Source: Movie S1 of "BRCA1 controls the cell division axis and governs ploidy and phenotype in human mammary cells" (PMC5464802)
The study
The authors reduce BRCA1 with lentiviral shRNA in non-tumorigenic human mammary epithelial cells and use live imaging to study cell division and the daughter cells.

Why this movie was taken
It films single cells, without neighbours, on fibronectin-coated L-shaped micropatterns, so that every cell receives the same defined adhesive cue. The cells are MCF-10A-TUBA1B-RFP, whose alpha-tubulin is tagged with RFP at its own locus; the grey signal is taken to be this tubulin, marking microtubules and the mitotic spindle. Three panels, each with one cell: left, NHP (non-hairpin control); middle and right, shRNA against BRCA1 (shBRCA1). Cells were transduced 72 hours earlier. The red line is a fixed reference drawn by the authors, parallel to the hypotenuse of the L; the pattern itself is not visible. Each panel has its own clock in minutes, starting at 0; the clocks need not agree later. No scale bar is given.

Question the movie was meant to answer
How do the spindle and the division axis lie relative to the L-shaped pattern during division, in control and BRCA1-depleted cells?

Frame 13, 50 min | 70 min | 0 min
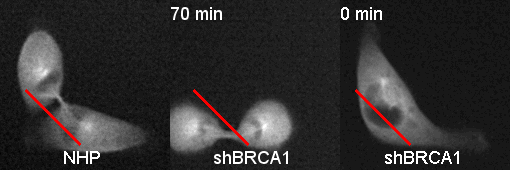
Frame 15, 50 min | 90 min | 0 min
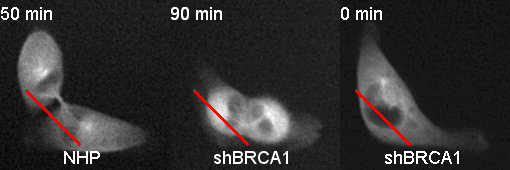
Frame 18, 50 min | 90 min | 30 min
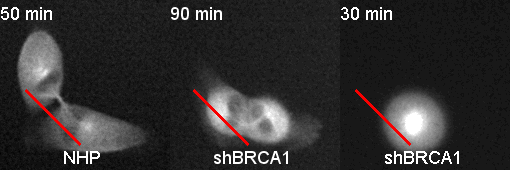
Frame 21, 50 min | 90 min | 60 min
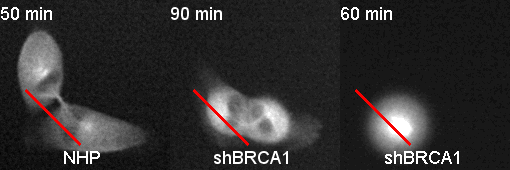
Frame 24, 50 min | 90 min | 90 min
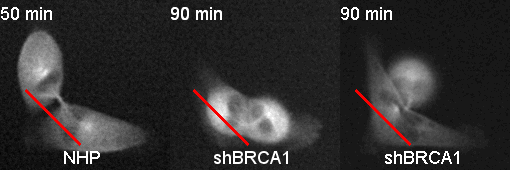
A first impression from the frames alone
Poles start aligned with the reference line, then the axis leaves both the line and the substrate plane during rounding. Seen: two tubulin foci lie on opposite sides of the nucleus, nearly parallel to the line, at 10 min and within about 10° of it at 20 min. By 30 min the round cell holds a compact, nearly circular tubulin mass. At 70 min one daughter is sharp and low while the other is a diffuse glow, as expected from a division with a strong depth component. Known: prophase centrosomes can be placed by nuclear cues without the cortex, while metaphase orientation on adhesive patterns depends on retraction fibres and cortical dynein pulling. Inference: the fault may be failure to hand over from nuclear to cortical placement at rounding, or to keep the spindle parallel to the substrate, rather than failure to set an initial axis.

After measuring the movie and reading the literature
BRCA1-depleted cell's spindle wanders, already reported in paper
In one of the two BRCA1-depleted cells filmed, the spindle poles start along the expected axis and the cell finally divides across it with one daughter higher than the other, but the spindle comes back to the expected axis in between, so this is the turning spindle the paper already reports, not an axis simply lost at rounding.

Limits first. The hand-over idea needs a control at the same stage, depth data and a cortical marker; the movie has none. The pattern is clear in 1 of 2 shBRCA1 cells. The other does not repeat it: its foci, if they are poles, are about 22° off the line, then the round cell holds +7, +1 and +19° and divides with both daughters in focus. That cell, if anything, suits a fault by the time of rounding.

On an L-shaped pattern a control mammary cell should divide along the hypotenuse. The first reader saw poles start on this axis, then leave both the line and the substrate plane during rounding.

The beginning and end are real in the right-hand cell. Two tubulin foci flank the nucleus at -44°, then about -35°, against a line at -45°. At 70 min one daughter is sharp and the other a glow: the edge-sharpness ratio is 6.17, against 1.01 in the control and 1.13 in the middle cell. The daughters therefore lie at different depths, though displacement after cleavage cannot be excluded at 10-min sampling.

The middle of the story fails. At 30 min the mass is too round to read, but at 40 and 50 min, in a round cell, it lies at -44° and -43°, stable across 21 threshold and mask choices and not created by the red line. Low absolute thresholds give -27/-28°, still nearer the line than the final axis, and saturation and blur remain. The authors' lines on this cell run about 80°, -41°, +45° (Fig 4D), although at the frame matching their middle panel I find a near-round mass at -21°. Alignment appears regained after rounding and lost before the daughters appear.

In Movie S2, 1 of 2 HMMR-overexpressing HeLa cells likewise starts near the line, leaves, returns and leaves again. Movie S3 shows no poles.

The paper says spindles 'often rotated during division', measures tilt in fixed stacks (Fig 1E, S1A), and reports reduced cortical NUMA asymmetry. HMMR work reports similar rotation. Nuclear placement of prophase centrosomes and LGN-dependent realignment after rounding are known without BRCA1. Mutant-cell figures on the L give anaphase angles only.

What remains unreported, as far as I found, is the prophase pole angle with BRCA1 low, seen clearly in one cell. The cause is untested here. Verdict: observation partly right, interpretation not supported, phenotype already in the source paper.

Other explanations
1. Failed hand-over from nuclear to cortical placement at rounding (about 15%). Tests needed and not possible here: a control at the same stage (no control frame shows separated foci), z data, cortical NUMA/LGN. For: aligned foci, then no readable axis at 30 min; the middle cell goes from about 22° off to +7° and holds it (poles unsure). Against: the right cell's mass is back on the line at 40-50 min; the S2 cell also returns.
2. Tilt out of the substrate plane (about 70% at 60-70 min in this cell). For: daughter-focus ratio 6.17, short projected mass. Against: absent in the middle cell; already measured in the paper.
3. Whole-cell defocus or lifting (about 70% as a contributor to the round look at 30-60 min). For: soft edges. Against as full cause: two daughters in different planes in one image.
4. A daughter displaced after cleavage rather than a tilted spindle (about 25-30%). Not excluded: frame 22 may be after cleavage, 10-min gaps.
5. Red line creating the -43° angle (under 5%): masked, dilated and simulated. Asymmetric blur of a saturated mass creating it: not excluded (about 15%).

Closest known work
Nearest: PMC5464802 (source, opened): same cell, rotation and tilt phenotype. Left as new: only the prophase pole angle, in one cell.
PMC5681225 (opened, passages): HMMR-silenced HeLa show prolonged spindle rotation; GFP-HMMR 'spindle tumbling' on L patterns, citing the source. Same phenotype, other perturbation.
PMC9033786 (opened, passages): same group, BRCA1-mutant cells on L patterns misorient at anaphase, linked to PLK1 activity; no prophase pole data in passages read.
PMC10791920 (opened, passages): RPE-1 prophase centrosomes placed by a nuclear, LINC-dependent cue, independent of external cues; no BRCA1.
PMC7521479 (opened, passages): HeLa spindles rotate to the interphase long axis after rounding, LGN-dependent; no BRCA1.
PMC7262599 (search opening only, not opened): perinuclear actin and prophase centrosome position.

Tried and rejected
Red line as source of the -43° angle: rejected. Angles at frames 18 and 21: near-round, not used. Spindle shortening converted to a tilt angle: abandoned (saturation, defocus). Control at the two-foci stage: no such frame. S3: bright field. S2 frame 16, middle cell: a single streak, not a pole pair. My first wording, that continuing rotation explains the shBRCA1 cells: narrowed, because the middle cell holds a wrong axis within about 18° once round. Repeated frames: each panel is essentially static outside its own clock, so only active frames used.

